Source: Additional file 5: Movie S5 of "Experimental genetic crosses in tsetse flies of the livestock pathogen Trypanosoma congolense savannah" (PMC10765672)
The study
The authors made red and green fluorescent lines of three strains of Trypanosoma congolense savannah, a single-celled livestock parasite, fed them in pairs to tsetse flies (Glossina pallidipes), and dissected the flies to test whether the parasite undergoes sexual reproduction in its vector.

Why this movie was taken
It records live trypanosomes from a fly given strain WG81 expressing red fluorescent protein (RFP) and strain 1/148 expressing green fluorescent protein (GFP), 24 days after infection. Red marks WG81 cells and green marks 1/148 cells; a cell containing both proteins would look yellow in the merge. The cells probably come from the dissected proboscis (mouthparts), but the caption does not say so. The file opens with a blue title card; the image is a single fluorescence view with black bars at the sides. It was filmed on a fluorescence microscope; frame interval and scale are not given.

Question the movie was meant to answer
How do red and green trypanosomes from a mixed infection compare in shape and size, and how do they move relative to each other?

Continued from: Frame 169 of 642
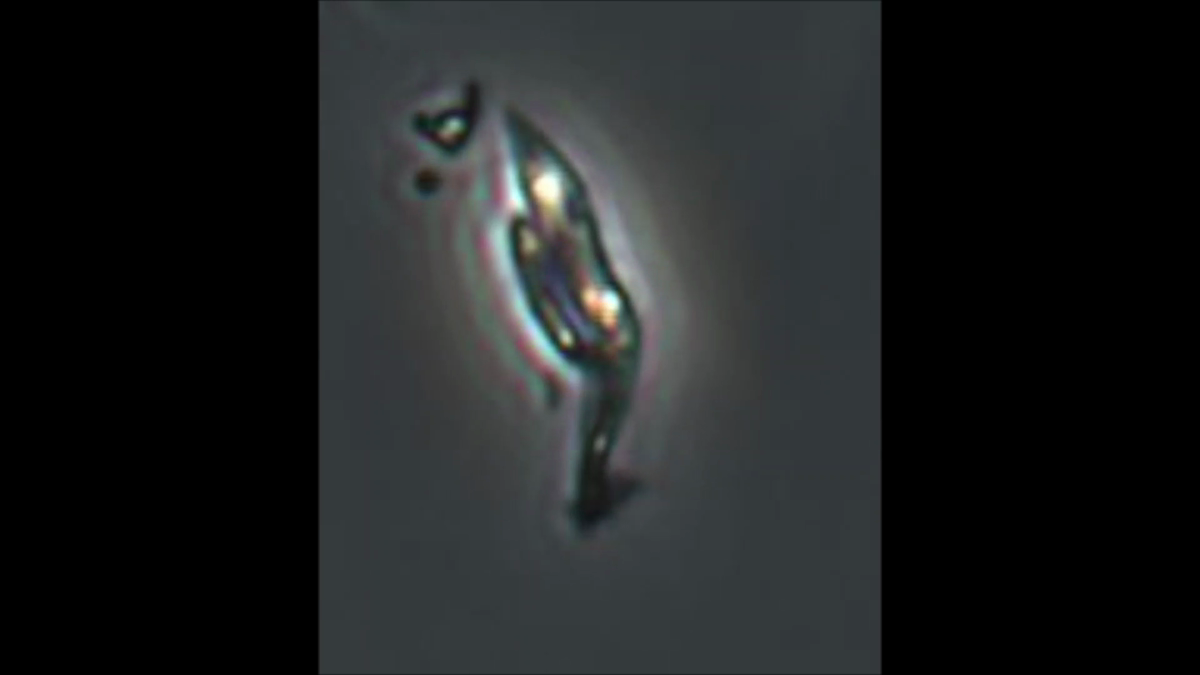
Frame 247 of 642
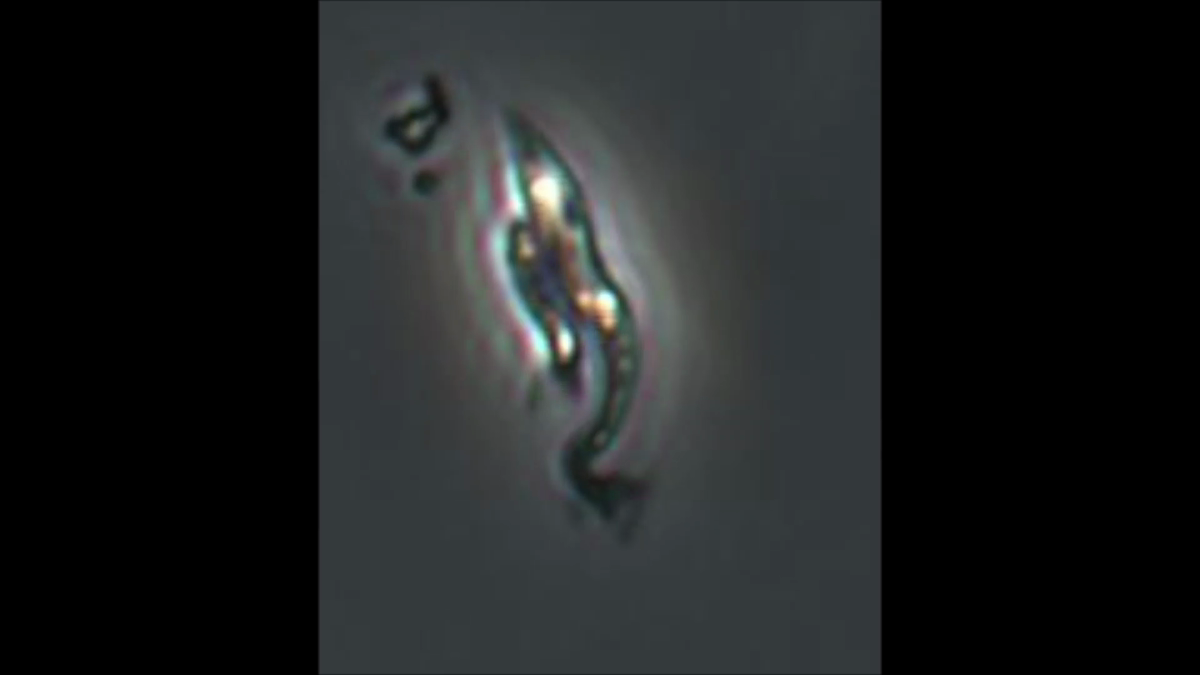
The shorter trypanosome body has one end that moves on its own. The end nearest the extension, which looked joined to the long body, comes away, hooks outward, straightens, curls again and now hangs free, so the gap opens on that side. Contact at that end was therefore only overlap: the bodies stay together along their wider region, near the long body's pointed end. A single folded cell becomes less likely. Two adhering cells, or a late division with flagellar ends free and posterior ends still joined, fit better.

Meanwhile the long body's extension goes from nearly straight to a deep S-bend, partly straightens near frame 235 and bends deeply again, with the clump staying in place. A flagellum bending against a point held by the clump could buckle it this way. A long thread extends from beyond the clump at frame 235, probably the free flagellar tip swinging wide. Each cell changes shape without a fixed relation to the other, so each is probably driven by its own flagellum, though I cannot trace either one along the body. I see no entwining or fusion, and strain remains unreadable.

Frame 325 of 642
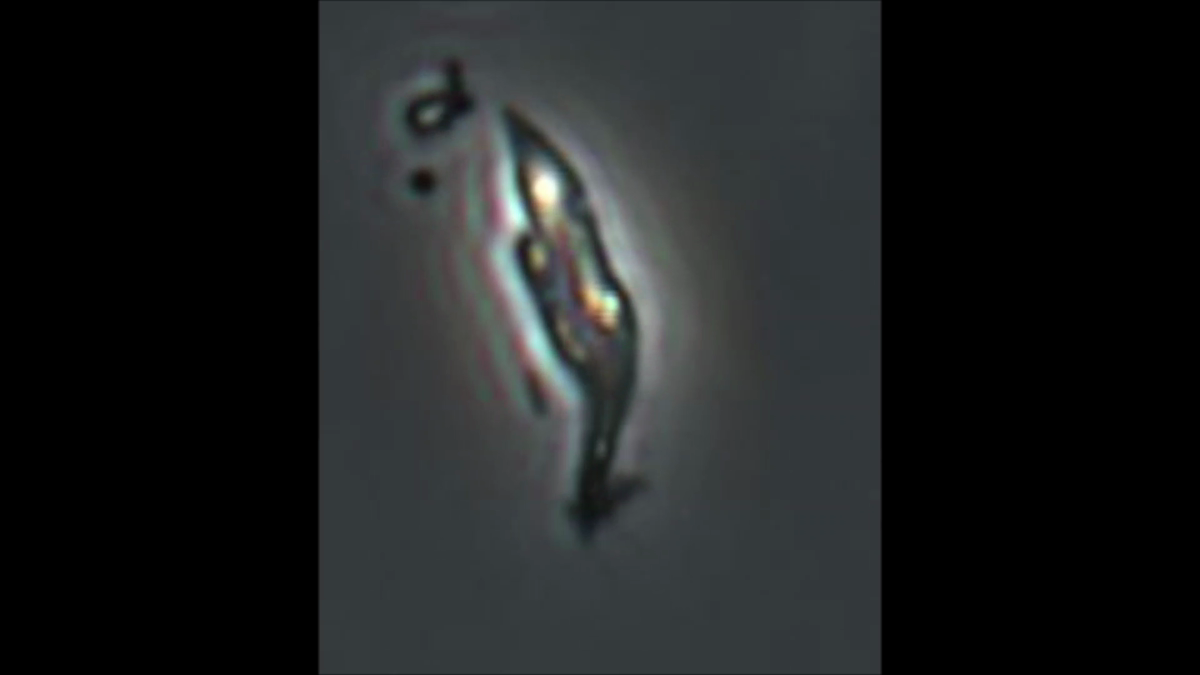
The shorter trypanosome's free end swings back to the long cell's extension early in the interval (by about frame 259), so the open gap was one phase of its movement rather than the start of separation. A fine point then juts from the far side of the extension through about frames 265–295. The point withdraws and a gap briefly reopens as the extension makes another S-bend (frames 301–307), and by the end the two parts lie along each other as one tapering outline. Most likely the shorter cell's flagellar tip crossed over or under its neighbour and swung back, though this view cannot show which lies on top.

Such crossing is what entwined flagella would look like briefly, but I see no repeated winding, and two beating flagella on joined bodies would cross by chance. The wide region keeps its bright spots and contact throughout, so adhesion or late division still fits, and the merged outline is overlap, not evidence of fusion.

Beyond the clump a long, curved thread stands out sharply at frame 319 and is gone at 325. This is probably the long cell's free flagellar tip beating past the clump, so any tether holds the flagellum partway along.

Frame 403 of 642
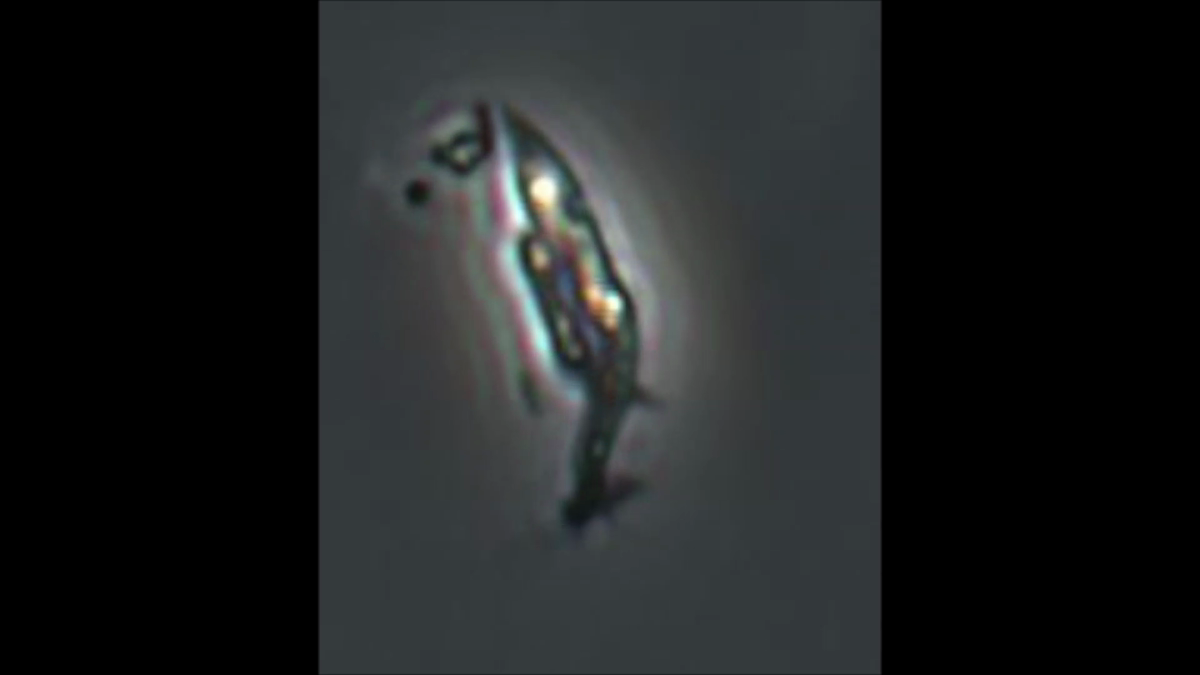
The shorter trypanosome's free end crosses its neighbour again, so the earlier crossing was not a single accident. A fine point shows briefly on the far side of the long cell's extension at frame 331, then is absent while the two free parts lie together as one tapering outline, with only small bends. Late on, the shorter body's end pulls inward and shows a distinct rounded edge (frames 379–385), and the point re-emerges on the far side from 391, much as before. Probably one flagellum keeps sweeping over or under the other as dynein bends it. A repeat on the same side suits bodies held at a fixed angle, which would bring a beating flagellum back to the same place. It is also compatible with flagella loosely interlocking, but I cannot follow a full turn around the partner.

The bodies keep their contact and their bright internal spots, with no sign of fusion or separation. The thread beyond the dark clump shows again, faintly, at frames 361 and 391, in keeping with a free flagellar tip whose shaft is held partway along.

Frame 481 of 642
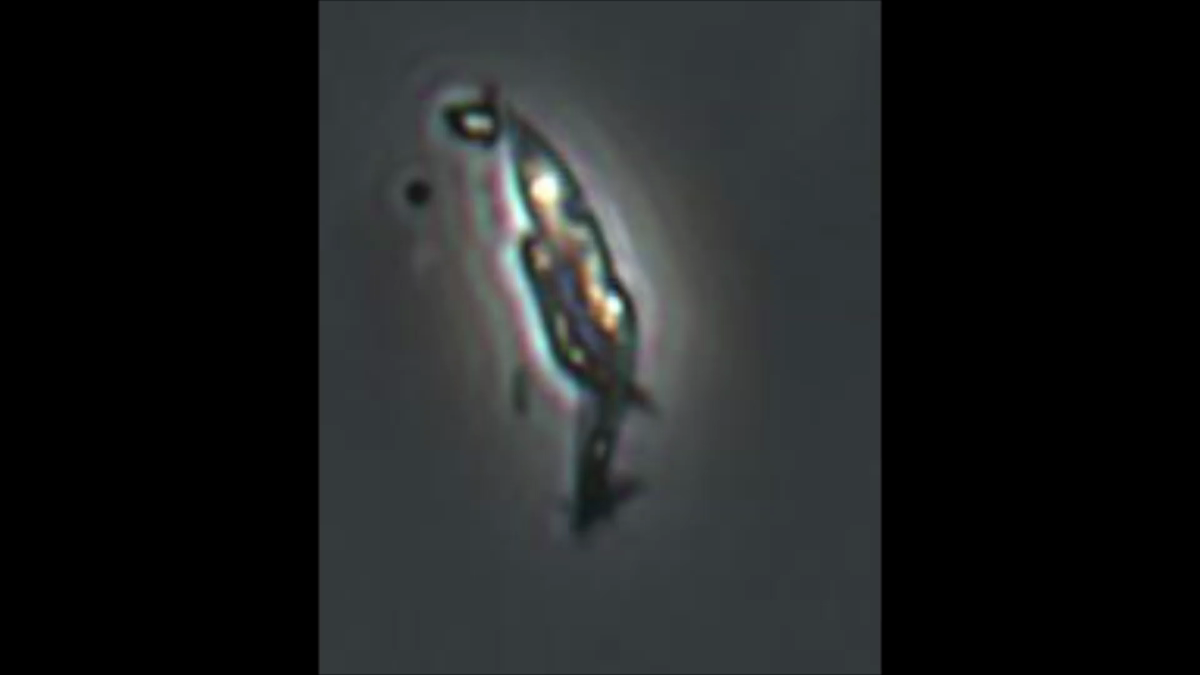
The shorter trypanosome's free end now crosses the long cell's extension in most images rather than only now and then. Its outline runs across the base of the extension into a fine point on the far side. The point is clear at frames 409, 427 and 451, is lost at 421 and almost lost at 457, and is clear again by the end. The flagellum is therefore still moving; its tip either withdraws and returns or twists out of focus while its base stays put.

Flagella hooked around each other could cross this often, but so could two joined bodies lying flat with one tip sweeping over the other. The gaps argue against a tight hook, and I still see no full turn of one flagellum around the other. The long extension makes only small bends, far short of its earlier S-bends, perhaps because the crossing and the clump restrain it, or because the beat is weakening. The thread beyond the clump still changes position, faint at frame 433 and extended at 445, so its flagellar tip has not stopped. The bodies keep their contact and internal spots, with no sign of fusion or separation.

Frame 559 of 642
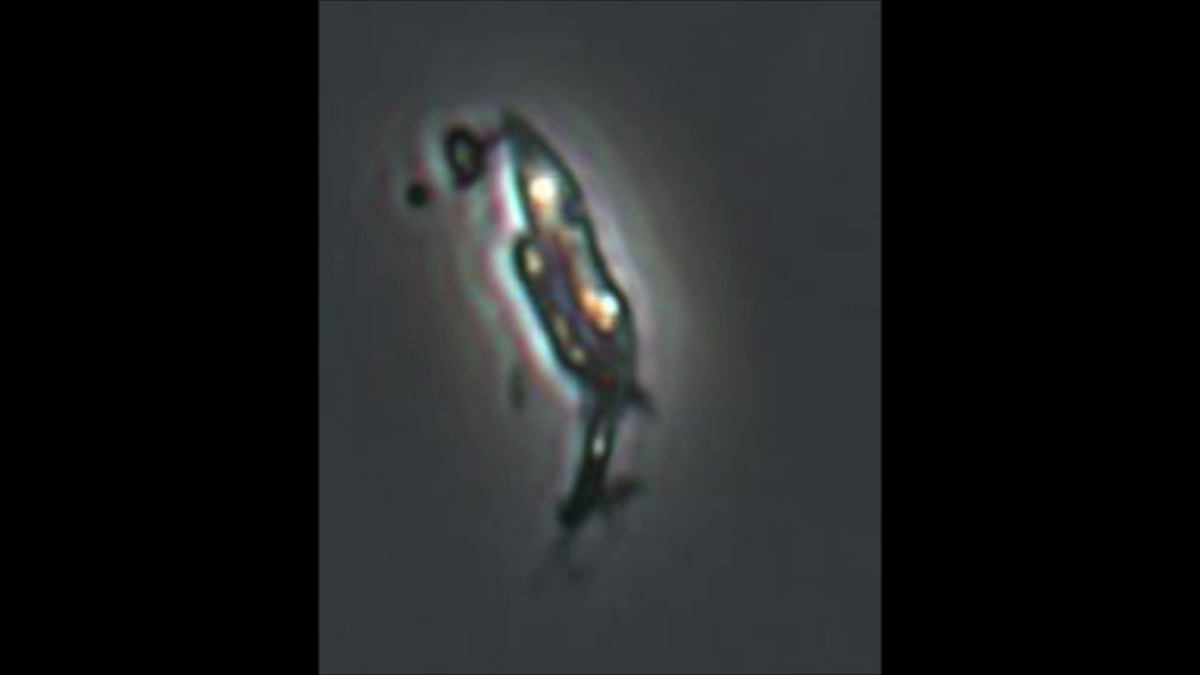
The shorter trypanosome's flagellar point is still beating across its neighbour. It almost vanishes near frame 493, returns by 505, is lost or barely visible again for longer (about 523–535), then reappears on the same side of the extension's base. Withdrawal or a twist out of focus could each explain the gaps. A lasting hook between the flagella is now still less well supported than one flagellum repeatedly sweeping past the other from joined bodies.

The long cell's extension makes only modest bends, but the curved thread beyond the dark clump hooks down at frame 487 and is visible again at the end. It is probably the free flagellar tip, which fits the clump loading or tethering the flagellum partway along.

At the pointed end, the ring-shaped particle slowly swivels while staying close, as if loosely stuck to the cell. The bodies keep their contact and bright internal spots, with no visible fusion or separation.

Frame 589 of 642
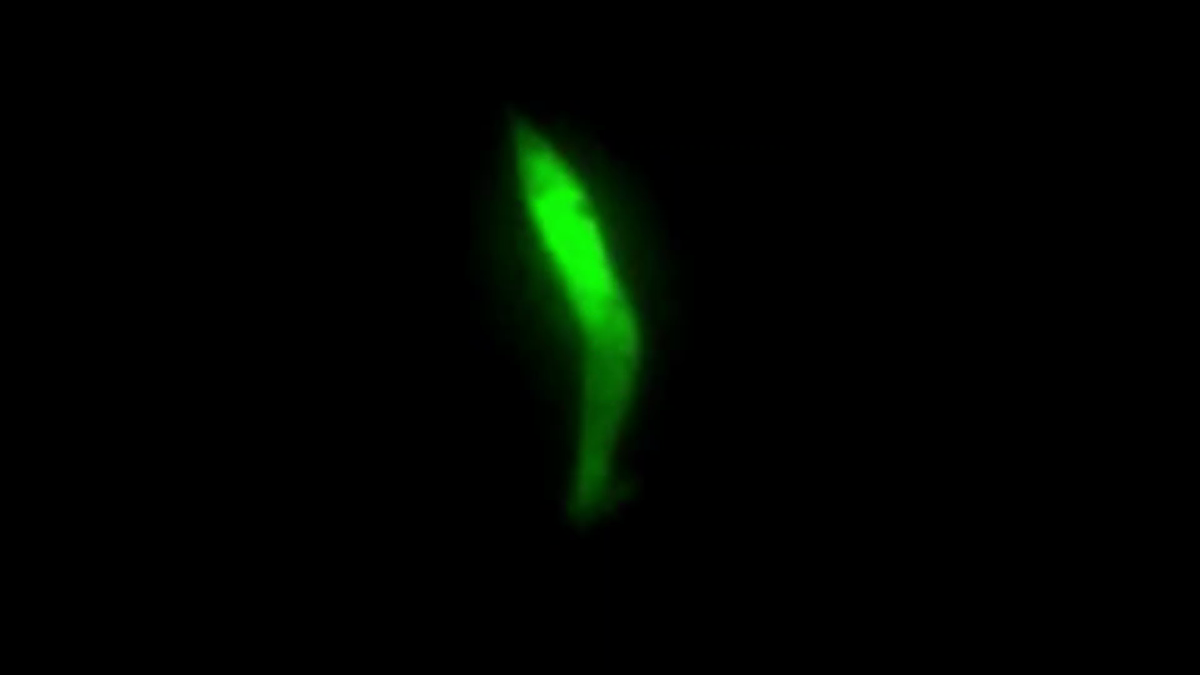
The GFP view identifies the long trypanosome as strain 1/148: its reporter fills one continuous cell from the pointed end to the region beside the clump. Across the shorter body GFP only fades steadily with distance from 1/148, with no second cell outline, so the partner shows no clear GFP of its own. This makes late division or one folded cell, which I had kept open, unlikely, because joined daughters would share GFP-filled cytoplasm. It also argues against fusion, since no GFP has visibly passed across the contact. The partner is probably WG81, but that needs the RFP view.

GFP also runs down the extension, so it is mainly the tapering anterior cell body, with the flagellum presumably attached along it, rather than bare flagellum as I suggested. Its weaker signal probably reflects thinner cytoplasm.

Just before the switch, the thread beyond the clump hooks and straightens, then the extension's end shows as a bright-centred ring, either a small loop or a tip turned toward the viewer, as in several earlier images. The partner's point meanwhile shrinks and disappears. Both cells are therefore still beating while their bodies stay together.

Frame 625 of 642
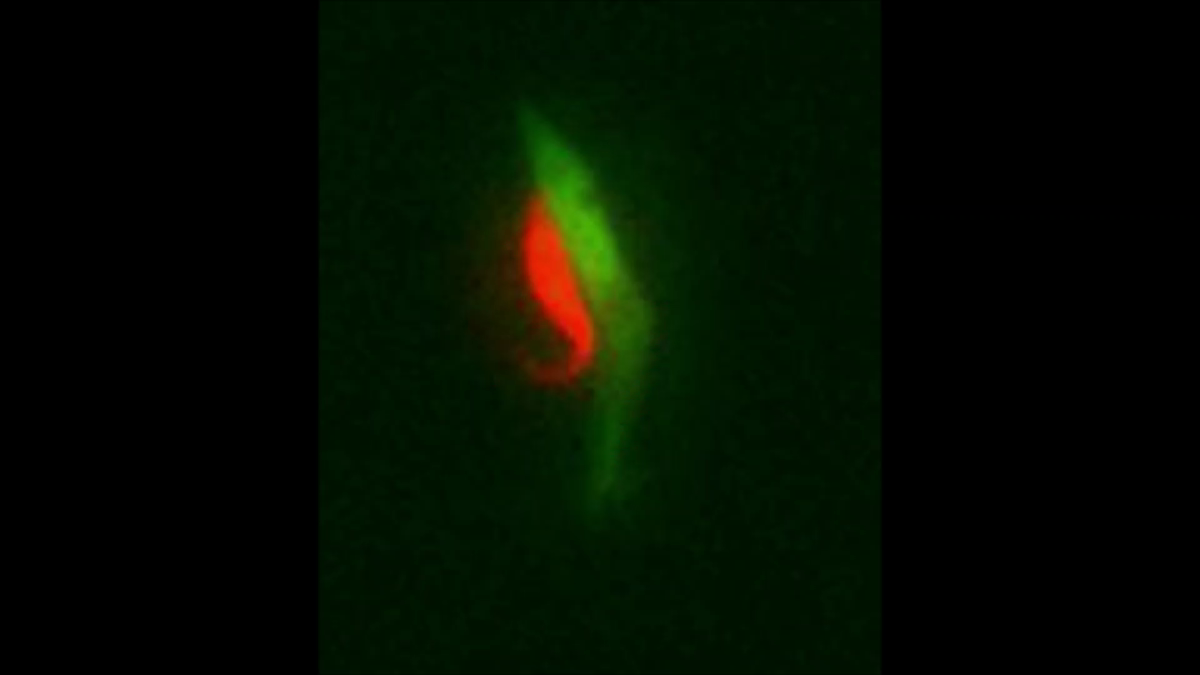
RFP now identifies the shorter trypanosome as WG81, so this is a pair from two strains, which all but rules out late division or one folded cell. WG81's filled body is a little over half the length of 1/148's, plump and tapering to a mobile end. *T. brucei* gametes are also short and wide, but carry a very long anterior flagellum (PMC3928991), which I cannot make out here and which soluble RFP may not show. In other work the *T. congolense* proboscis holds very long epimastigotes beside much shorter trypomastigotes (PMC3384477), so one pair cannot separate a gamete from another short life-cycle stage, or show a strain difference.

The 1/148 extension bends into an S. In the RFP images WG81's tapered end hooks outward, partly straightens, swings across toward 1/148's side, and is hooked outward again in the merge. This directly supports repeated sweeping across the partner. RFP reaches into the hook, so the moving part includes tapered cell body, not just the flagellum I described.

The merge shows the bodies alongside each other, with neither cell clearly filled with both reporters, and RFP alone shows no outline of 1/148's long extension. Close contact without detectable cytoplasmic mixing fits adhesion or a pre-fusion pairing, but does not demonstrate mating.

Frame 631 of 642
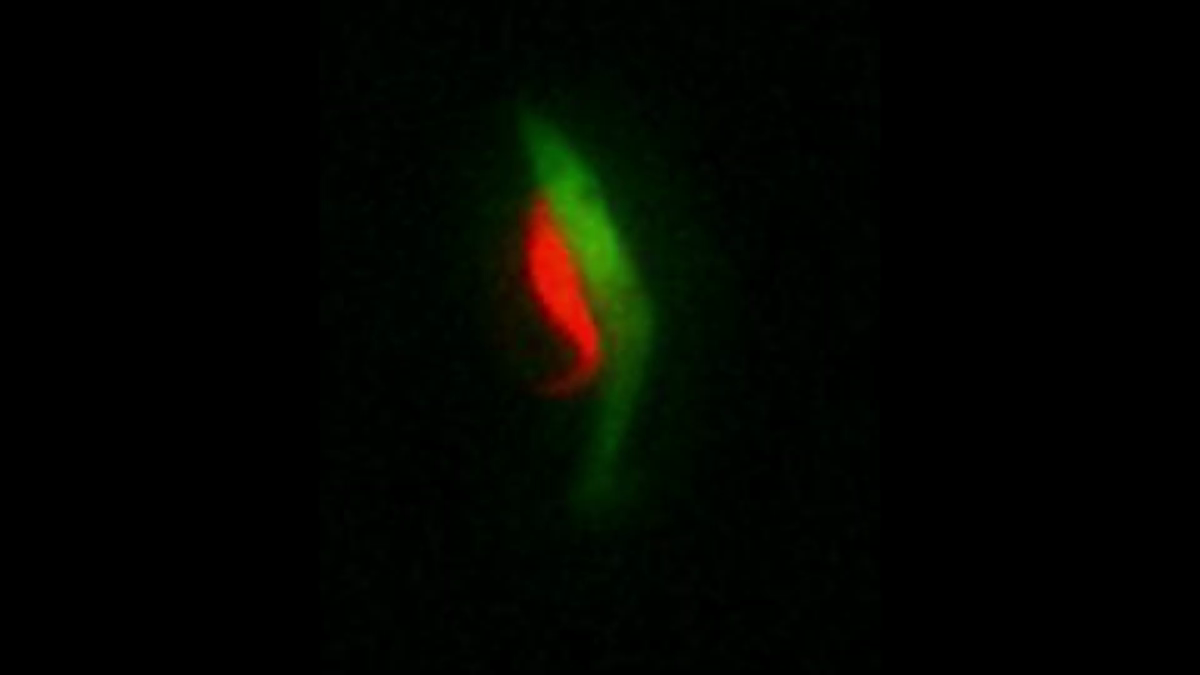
WG81's tapered end is still flexing while its plump body stays against 1/148. The hook opens slightly, from a curl turned back toward WG81's own body to a shallower outward sweep, as a flagellar bend passing along the attached, thinning cell end would produce. The far end of 1/148's extension shifts slightly toward WG81's side and blurs, probably through its own bending or a change of focus. The small independent movements of the two ends fit two cells held together along their bodies, with no flagellar winding visible here.

Each reporter still largely keeps to its own cell. A faint RFP tint lies over 1/148's wide body and the base of its extension, where they flank WG81, and fades away toward both ends of 1/148. Glow or overlap from the bright neighbour explains this better than transferred protein, which should diffuse through the whole cell. Only the background darkens: RFP in WG81 and GFP in 1/148 hold steady above it, so neither reporter is being lost. Contact persists without visible fusion, leaving adhesion and pre-fusion pairing both possible.

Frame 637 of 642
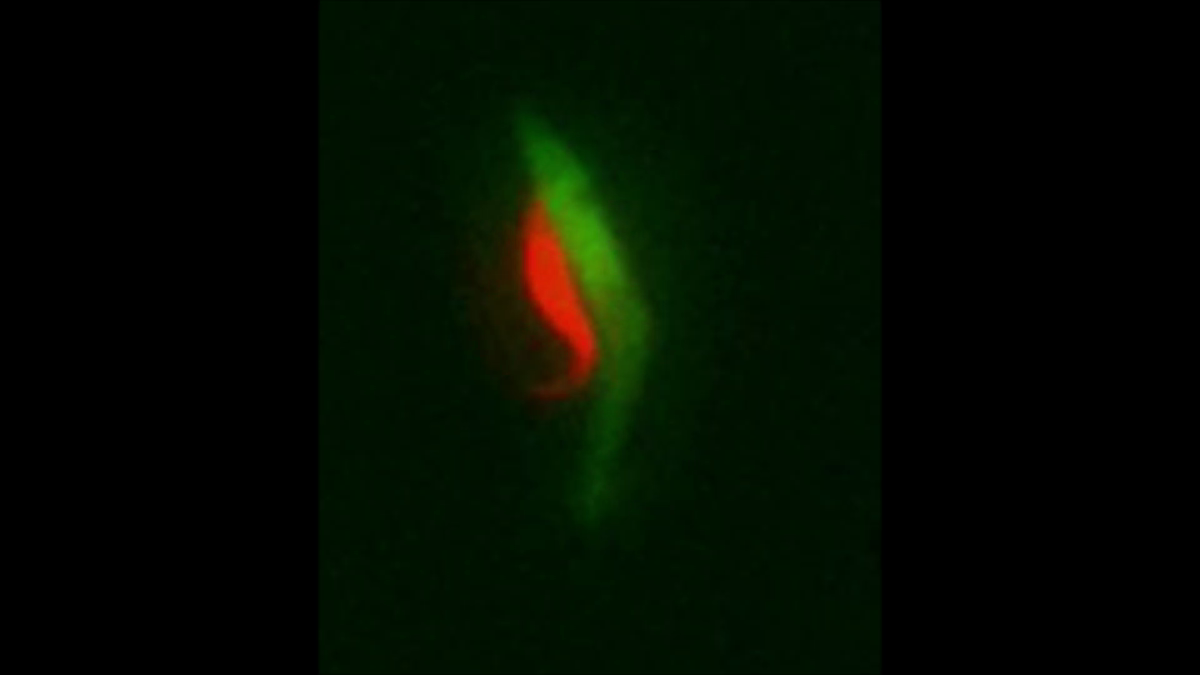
WG81 and 1/148 stay side by side while their free ends make only small movements. WG81's hook keeps its outward sweep, but its end thins to a fine thread, probably because the tapered tip twists edge-on or comes into focus. The far end of 1/148's extension goes from a broad blur to a narrower point reaching slightly farther, which fits a bend relaxing or the tip returning to the focal plane. Both flagella are probably still beating, without visible winding.

The RFP tint over 1/148 stays local to WG81's flank. A haze also lies on WG81's outer side, where there is no partner, but it is only about half as strong, so glow alone may not explain the tint. Light scattered by the partner, or bodies partly overlapping in depth, could add the rest; a trace of transferred RFP close to the contact cannot be excluded. The background brightens along with the haze, so expression has not changed.

Near the movie's end, the pair shows a short, plump WG81 cell held against a much longer 1/148 cell, with each reporter still largely confined to its own cell. That is lasting contact without demonstrated fusion.

